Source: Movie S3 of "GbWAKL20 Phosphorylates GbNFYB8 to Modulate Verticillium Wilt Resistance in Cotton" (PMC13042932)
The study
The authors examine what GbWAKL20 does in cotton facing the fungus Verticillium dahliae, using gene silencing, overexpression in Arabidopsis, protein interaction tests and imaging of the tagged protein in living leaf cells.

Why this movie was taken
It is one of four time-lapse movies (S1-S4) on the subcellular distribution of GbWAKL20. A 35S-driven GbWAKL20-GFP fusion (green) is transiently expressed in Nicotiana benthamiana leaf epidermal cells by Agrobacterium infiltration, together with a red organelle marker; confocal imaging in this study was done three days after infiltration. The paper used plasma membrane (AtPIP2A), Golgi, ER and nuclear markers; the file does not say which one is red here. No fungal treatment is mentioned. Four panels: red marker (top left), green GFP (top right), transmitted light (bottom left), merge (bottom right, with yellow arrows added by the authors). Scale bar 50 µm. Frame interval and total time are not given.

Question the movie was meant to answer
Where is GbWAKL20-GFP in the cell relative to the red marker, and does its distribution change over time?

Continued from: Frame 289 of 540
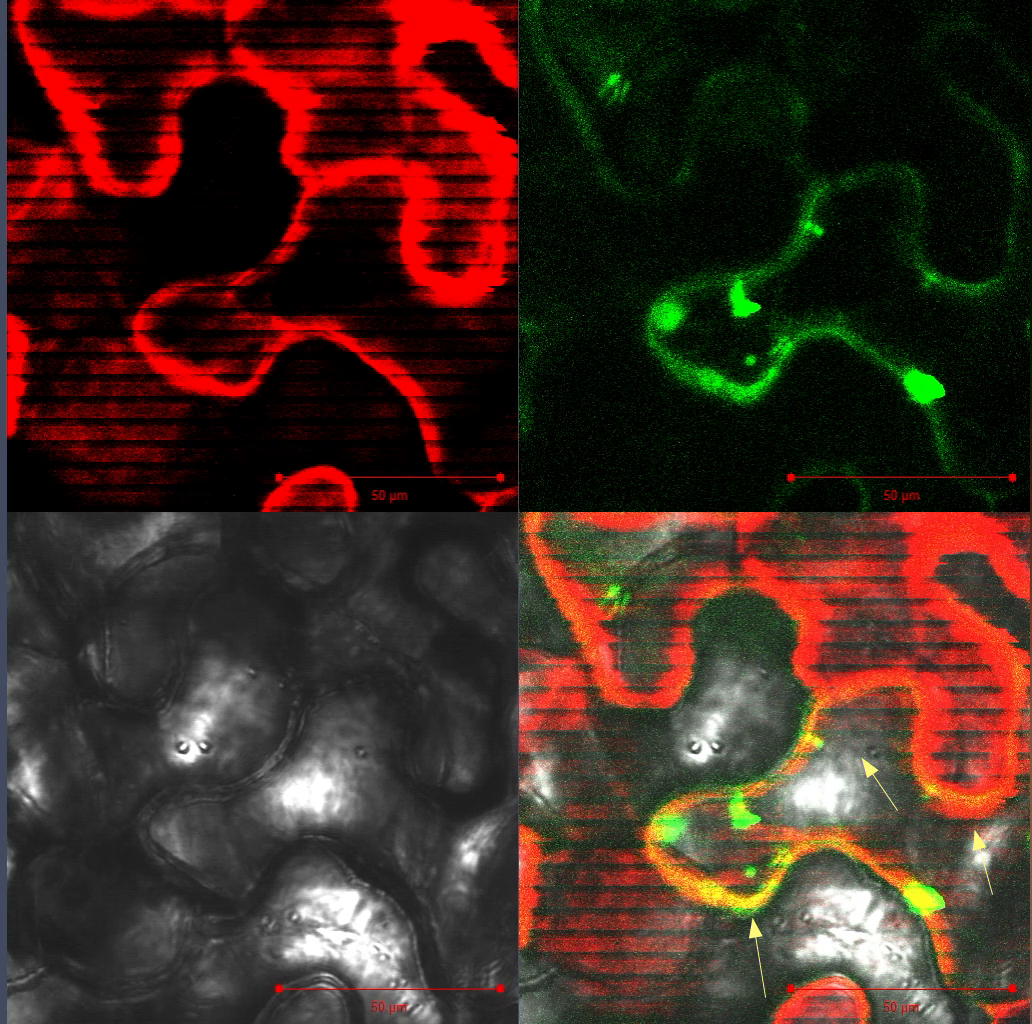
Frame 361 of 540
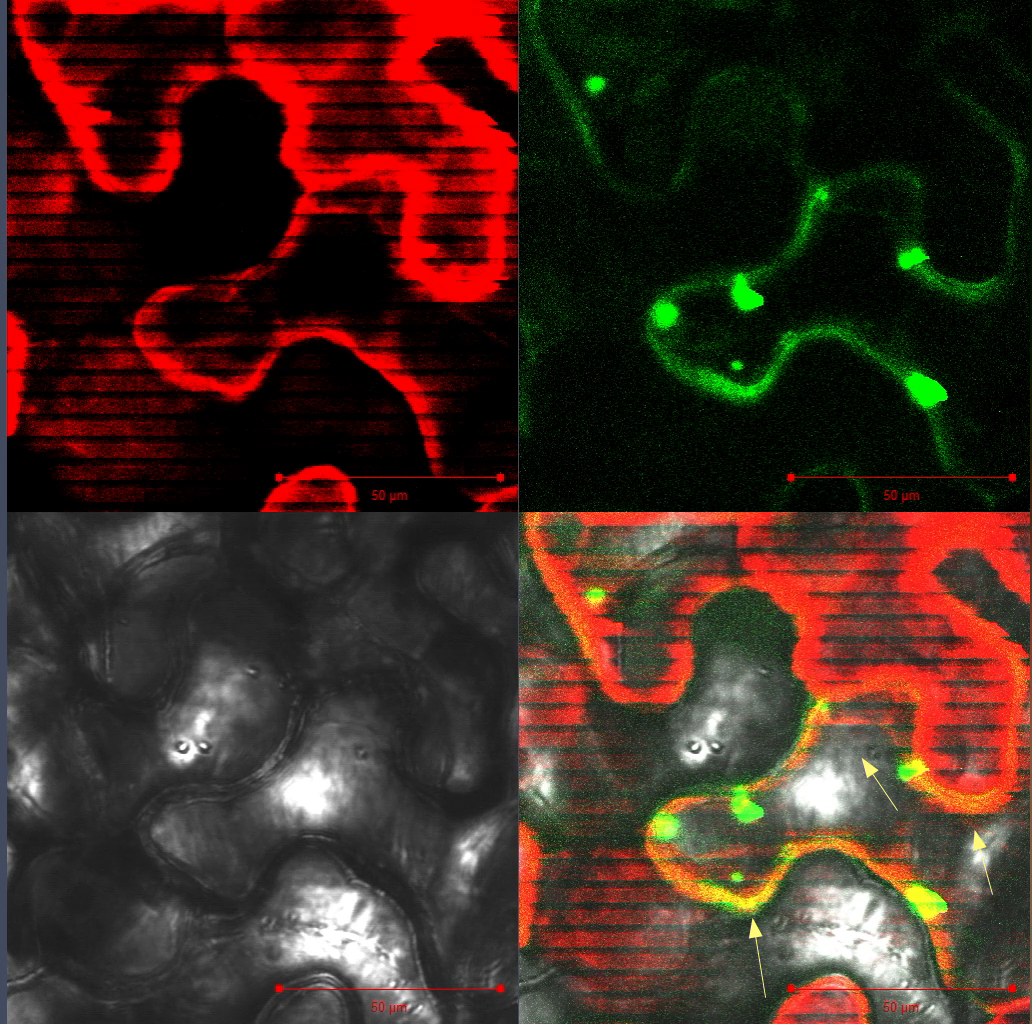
Streaming carries another GbWAKL20-GFP body into view past the right-hand lobe, showing that the cortical cytoplasm itself is a transport route. The body enters from beyond the field, follows the curve of the lobe tip and climbs its inner flank, about 27 µm along its path, then nearly stops and takes on a two-lobed outline. It seems to lie on the strongly expressing cell's side of the wall. It may be a new arrival or one that left earlier.

As it slows, a thin marker-bearing strand with faint GFP forms across to the upper junction, and the short body there moves about 8 µm up to that junction. The same actomyosin remodelling probably drives both, although the newcomer's path along the cortex is distinct from this strand.

The body in the weakly expressing cell loses its comb-like edges, becomes round and shifts about 4 µm, consistent with slowing. The upper-rim, lobe-tip and neck bodies stay docked, and the small round spot drifts only about 3 µm. The peripheral outline persists without evidence of membrane exchange.

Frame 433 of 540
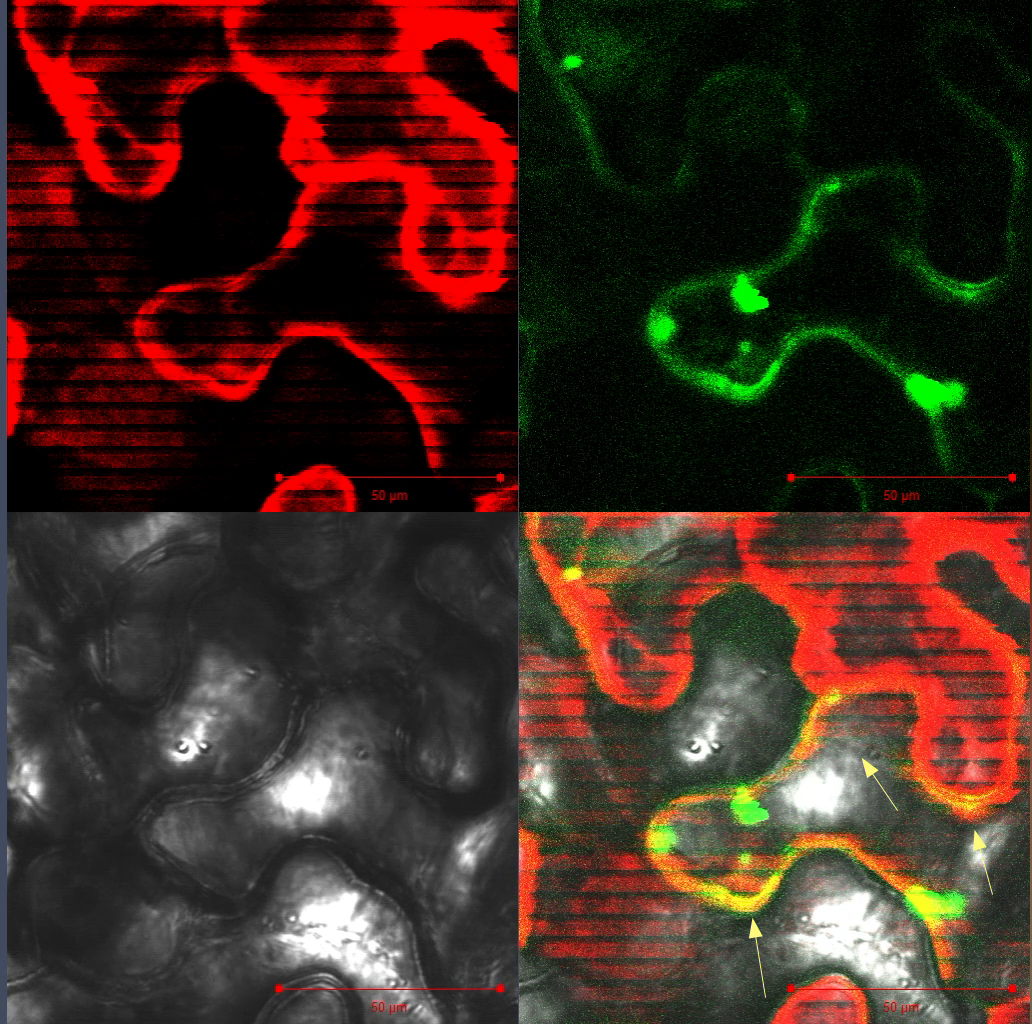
Streaming brings GbWAKL20-GFP bodies together at the neck while a fragment takes another route. The body on the right-hand lobe's flank splits early, and its main part crosses about 20 µm of interior to the neck. As it nears, a second bright body appears beside the neck cortex; it may be the other half, having travelled out of focus, or a separate compartment. Both join the neck body and all boundaries are lost by mid-interval. The joint mass then compacts and pushes a projection toward the cell interior, ending about 40% larger in area than the neck body was. The neck site can therefore capture and hold passing compartments, but the movie cannot tell membrane fusion from tight packing. No marker-bearing strand is clear along the crossing, so the carrier is probably too thin or out of focus.

A smaller spot stays behind on the flank, then moves late along the marker-bearing strand to the upper junction and merges with the short body there as the strand withdraws. That strand therefore does carry some GFP material.

In the weakly expressing cell, the body drifts about 7 µm to the marker-bearing cortex, an approach rather than proof of membrane delivery. The lobe-tip body and small round spot shift about 4 µm late on. The peripheral outline persists.

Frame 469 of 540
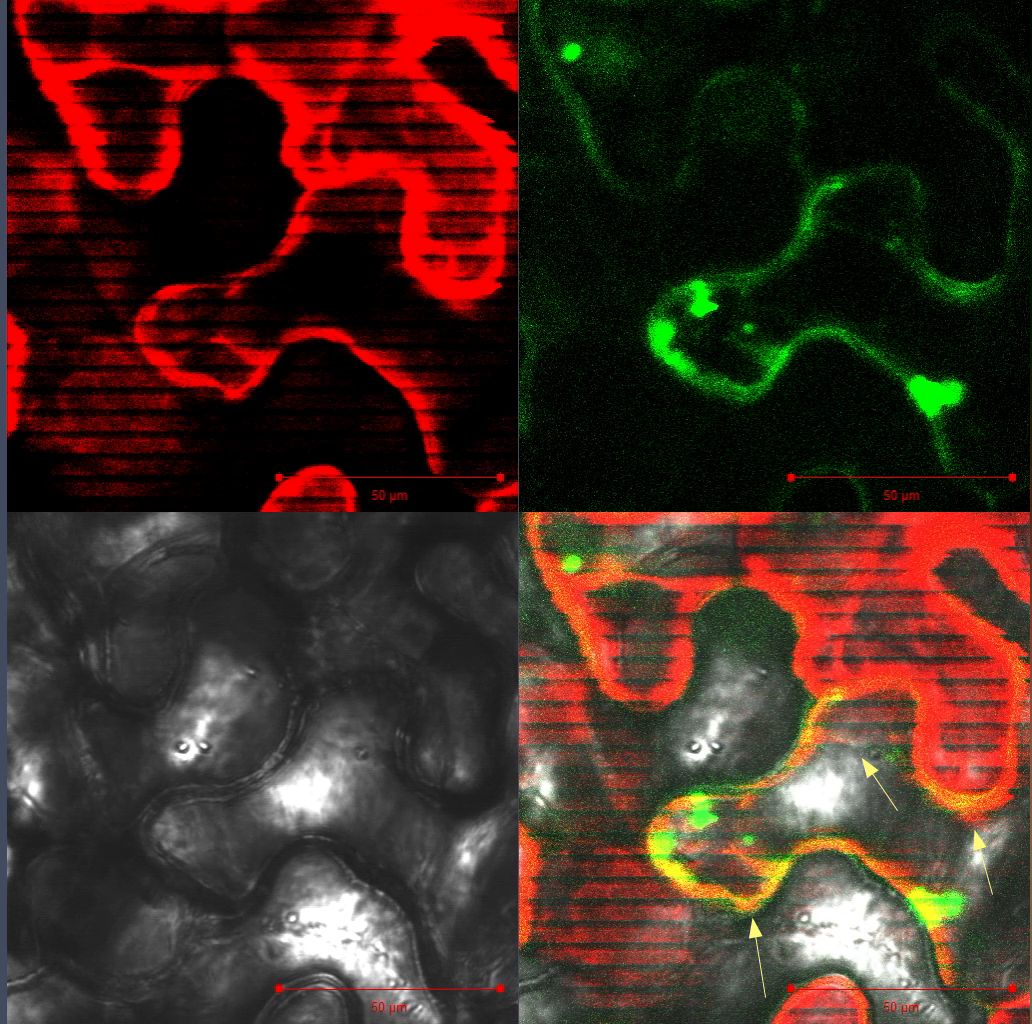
Streaming sweeps GbWAKL20-GFP material toward the lobe tip from both rims. The upper-rim body stays docked at first, then slides about 10 µm along the cortex and finally sags inward as it slows, again deforming like soft clustered membranes. Along the opposite rim, a cortical patch moves up from about midway along the rim and abuts the tip body, forming a band along the tip. This concentrates GFP locally without showing insertion into the plasma membrane.

Marker-bearing strands in the lobe reorganize around a marker-poor space, probably vacuole, and the small round spot shifts about 4 µm inward. A faint GFP spot appears late near the right-hand lobe's flank.

The neck mass keeps its size, its place and its projection toward the cell interior, so capture there has lasted. In the weakly expressing cell, a marker strand forms across a lobe mouth, and the GFP body rounds up and moves about 2 µm off the marker-bearing cortex. Its earlier overlap was therefore probably just proximity, and its approach did not end in visible delivery. The peripheral outline persists.

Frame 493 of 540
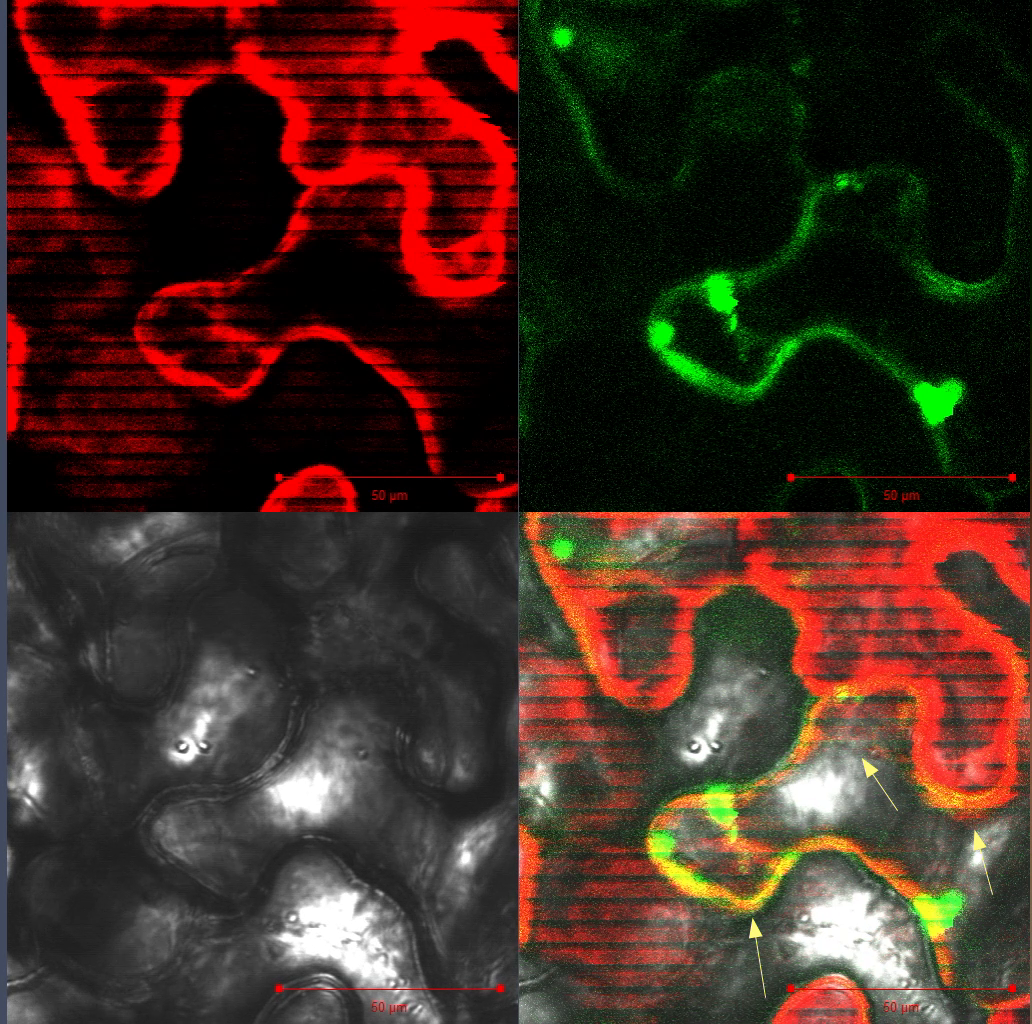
Streaming now feeds small GbWAKL20-GFP compartments one after another into the upper-rim mass, so this docking site gathers material as the neck site did. The small round spot, separate for most of the movie, moves about 5 µm and joins the mass. A second spot then appears near the lobe base, follows much the same path, and ends stretched against the mass, trailing fainter GFP. Their shared route points to one actomyosin strand, probably the marker-bearing one that runs beside it through most of this interval. Whether the compartments fuse is unresolved. The mass itself reverses its earlier slide, returning about 4 µm toward the neck.

At the lobe tip, the lower patch smooths into a cortical band while the tip body stays compact. The right-hand lobe's faint spot crosses about 15 µm to the cortex just below the upper junction before it is lost from view, so this crossing is used again. The elongated body at the junction gathers into a compact spot, and a smaller one shows beside it at the end. In the weakly expressing cell, the body moves about 4 µm and stays round. The neck mass remains docked, and the peripheral outline persists.

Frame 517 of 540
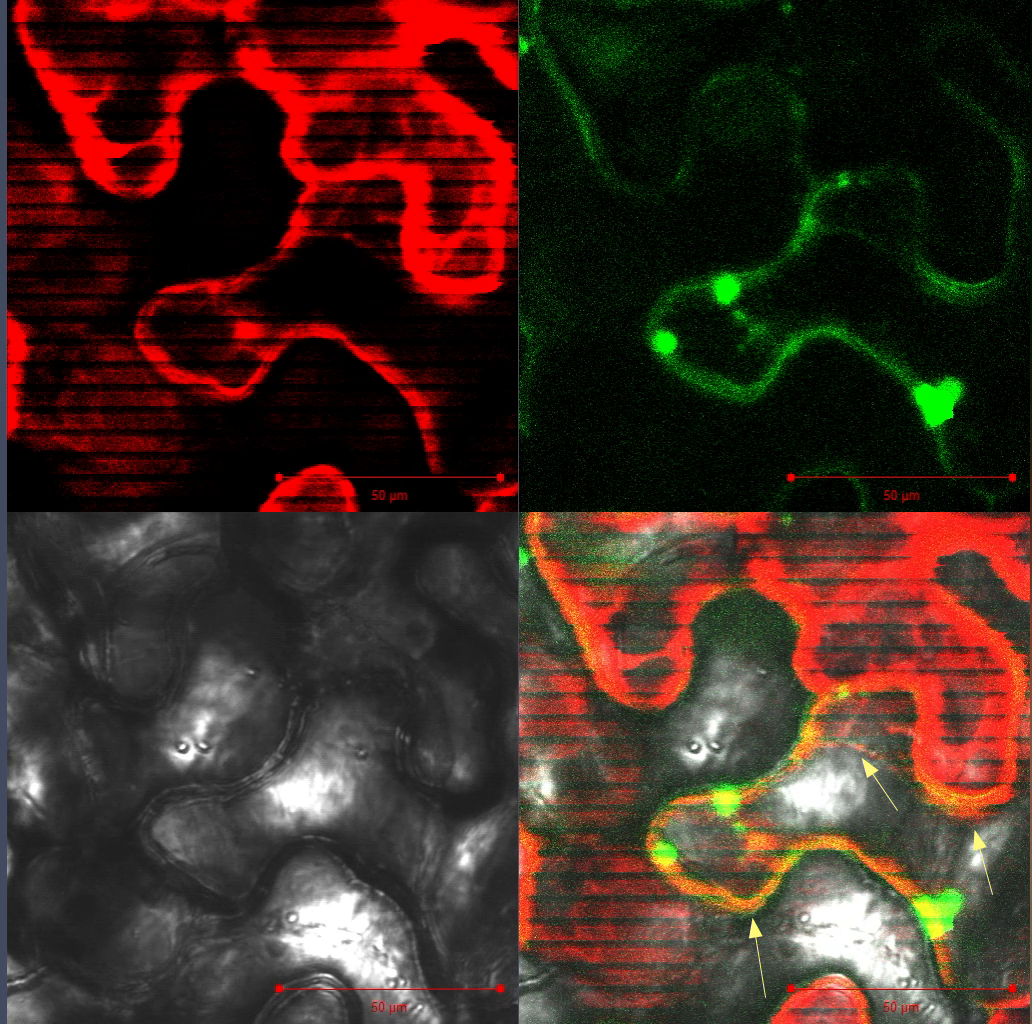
The upper-rim GbWAKL20-GFP mass rounds up, probably because streaming pulls on it less: it draws its stretched end in by mid-interval and becomes a compact body about 6 µm across. Rounding fits soft, cohesive material, although it occupies less of the plane, so some has probably left or gone out of focus. The faint trailing compartments stay behind in the lobe mouth, so not all the incoming material was captured. There, a marker strand first links to the upper rim, then collapses into a dense patch that lacks equally strong GFP.

The cortical GFP band near the lobe tip disperses mainly in the first half, while the tip body rounds up and shifts about 2 µm. The thinner outline persists, so the band was probably movable cytoplasmic or membrane material beside the plasma membrane.

At the upper junction, a strand carrying marker and faint GFP spans the right-hand lobe's mouth. The weakly expressing cell's body disappears late. A spot then appears about 9 µm away at the field edge, but on the far side of that cell's outline, so it probably belongs to the adjoining cell rather than being the same body. The neck mass stays docked.

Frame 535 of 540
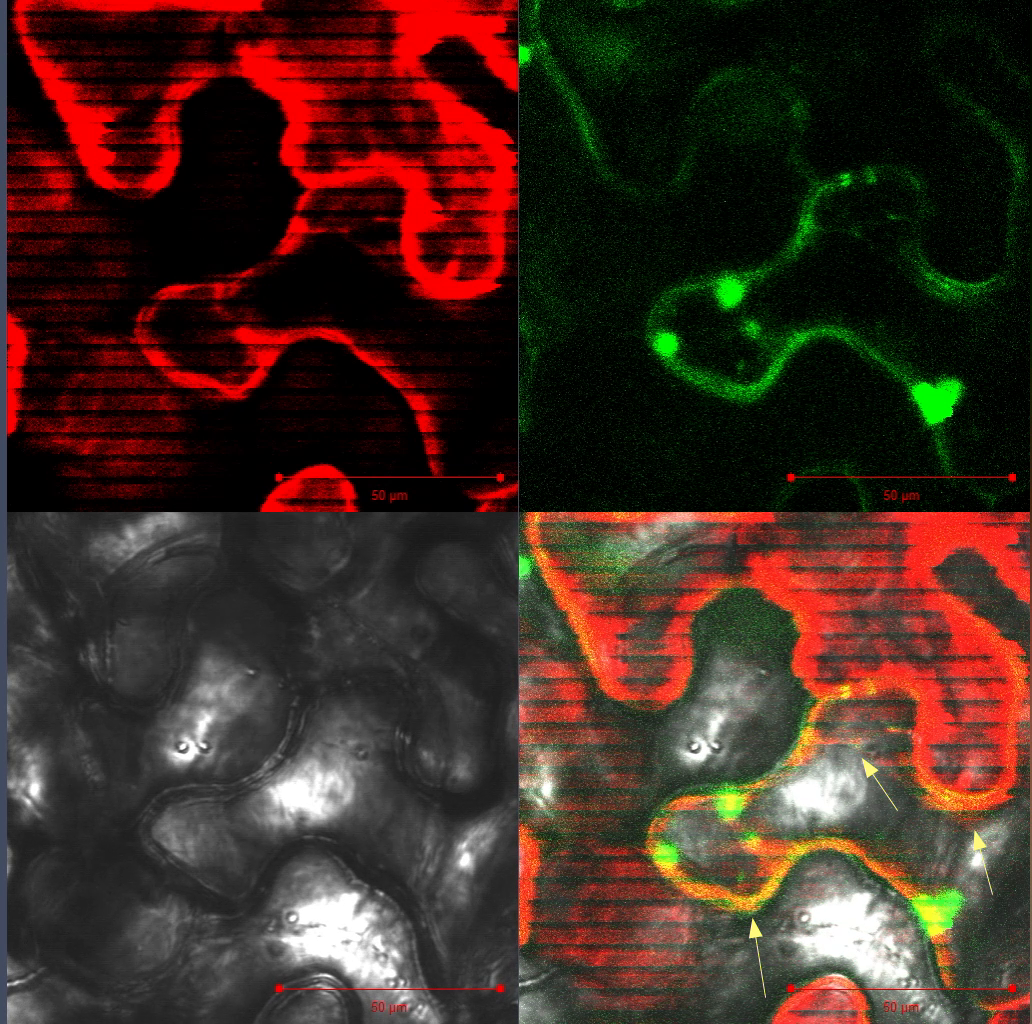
Streaming keeps dismantling cytoplasmic strands while the larger GbWAKL20-GFP bodies stay docked. At the lobe mouth, the dense marker patch spreads and thins into the lower-rim cytoplasm, whereas the nearest trailing GFP spot brightens and recedes to about 9 µm from the upper-rim mass, with a fainter one nearer the lower rim. One spot lies close beside the remaining marker, yet it gathers while the marker spreads, which suggests that these compartments are not simply the marked organelle. The strand across the right-hand lobe's mouth breaks up in both channels, leaving faint GFP fragments. Of the two small GFP spots along the cortex beyond the upper junction, the farther one brightens and moves about 2 µm away from the other. In the weakly expressing cell, the marker bridge across a lobe mouth also collapses into the cortex, and the GFP body in the adjoining cell at the field edge shifts only about 2 µm.

The upper-rim, tip and neck bodies barely move, and the outline persists. Over the movie, the fusion protein thus shows a stable peripheral pool and a mobile internal one; exchange between them, and the plasma membrane's exact share, remain unresolved.

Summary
In these leaf epidermal cells, a large vacuole presses the cytoplasm into a thin cortex and narrow strands, which streaming, probably actomyosin-driven, constantly rearranges. GbWAKL20-GFP occupies a peripheral pool that persists from frame 1 to 535 and a mobile internal pool of bodies up to about 8 µm across, larger where they join.

By frame 109, bodies move in opposite directions and one pulls off the lobe's upper rim. They cluster at the lobe base by frame 145, compact by 205, and separate along three routes by 253. Movement alternates with docking: the lobe-tip and upper-rim bodies settle by 289, and the neck body, in place from the start, captures two arriving bodies by 433 and keeps them to the end. Between 469 and 493 small compartments reach the upper-rim mass, which rounds up by 517. Strands carrying the marker form and collapse throughout. Each scan is held for six frames, so the movie contains 90 time points of unknown spacing and speeds are unknown.

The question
The movie answers partly. GbWAKL20-GFP follows the cell periphery, where it overlaps the marker, and also occupies internal bodies, which are marker-poor when free in the cell interior (frames 73, 253, 385). Its distribution clearly changes: compare the lower-rim patches in frames 1 and 109 with the separate bodies in 289 and 535. The outline persists, so the visible change is mainly relocation of internal material.

The peripheral overlap cannot prove plasma membrane residence, because the marker is unidentified and saturated and the cortical cytoplasm is too thin to separate from the membrane. The marker also dims by about a third, so its slow losses need not mean loss of organelle. No endocytosis or delivery is shown, and without a fungal treatment the movie cannot address infection responses.

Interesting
1. The neck body holds its place within about 3 µm while others stream, then retains two arriving bodies, ending about 40% larger in area (361–535). It may mark a cortical tethering site. Retention is clear; tethering is a guess. Actin and ER–plasma membrane contact-site markers, with latrunculin B, could test it.

2. The bodies deform, join and separate, and a bright one appears in a weakly expressing cell (289–505). Large bodies also occur in many cells of the study's three other movies, so they are not peculiar to this cell. They could be clustered endosomes, ER-derived bodies or soft overexpression assemblies. In other work, overexpressing an ER membrane domain of HMG-CoA reductase makes bodies of stacked ER up to 10 µm across in Arabidopsis that change shape and move, and similar bodies form in agroinfiltrated N. benthamiana (PMC8430881). Being marker-poor argues against such ER bodies only if the marker is an ER one. Deformability is fairly certain, identity unknown; the weak cell argues only modestly against a simple dose effect. Native-promoter expression, endosomal markers, FM4-64, FRAP and correlative electron microscopy would help.

3. Cortical patches and bodies seem to exchange material. Lower-rim GFP slides to the lobe base and joins the cluster by 145, which breaks into bodies by 253; another patch slides to the tip by 469 and disperses by 517. The sliding is clear, but transfer of protein is less certain because material can leave the focal plane. Bleaching is a weaker explanation, since one stretch of quiet outline loses only about a quarter of its GFP signal over the whole movie. Photoconvertible GbWAKL20 and timed z-stacks could track the transfer.

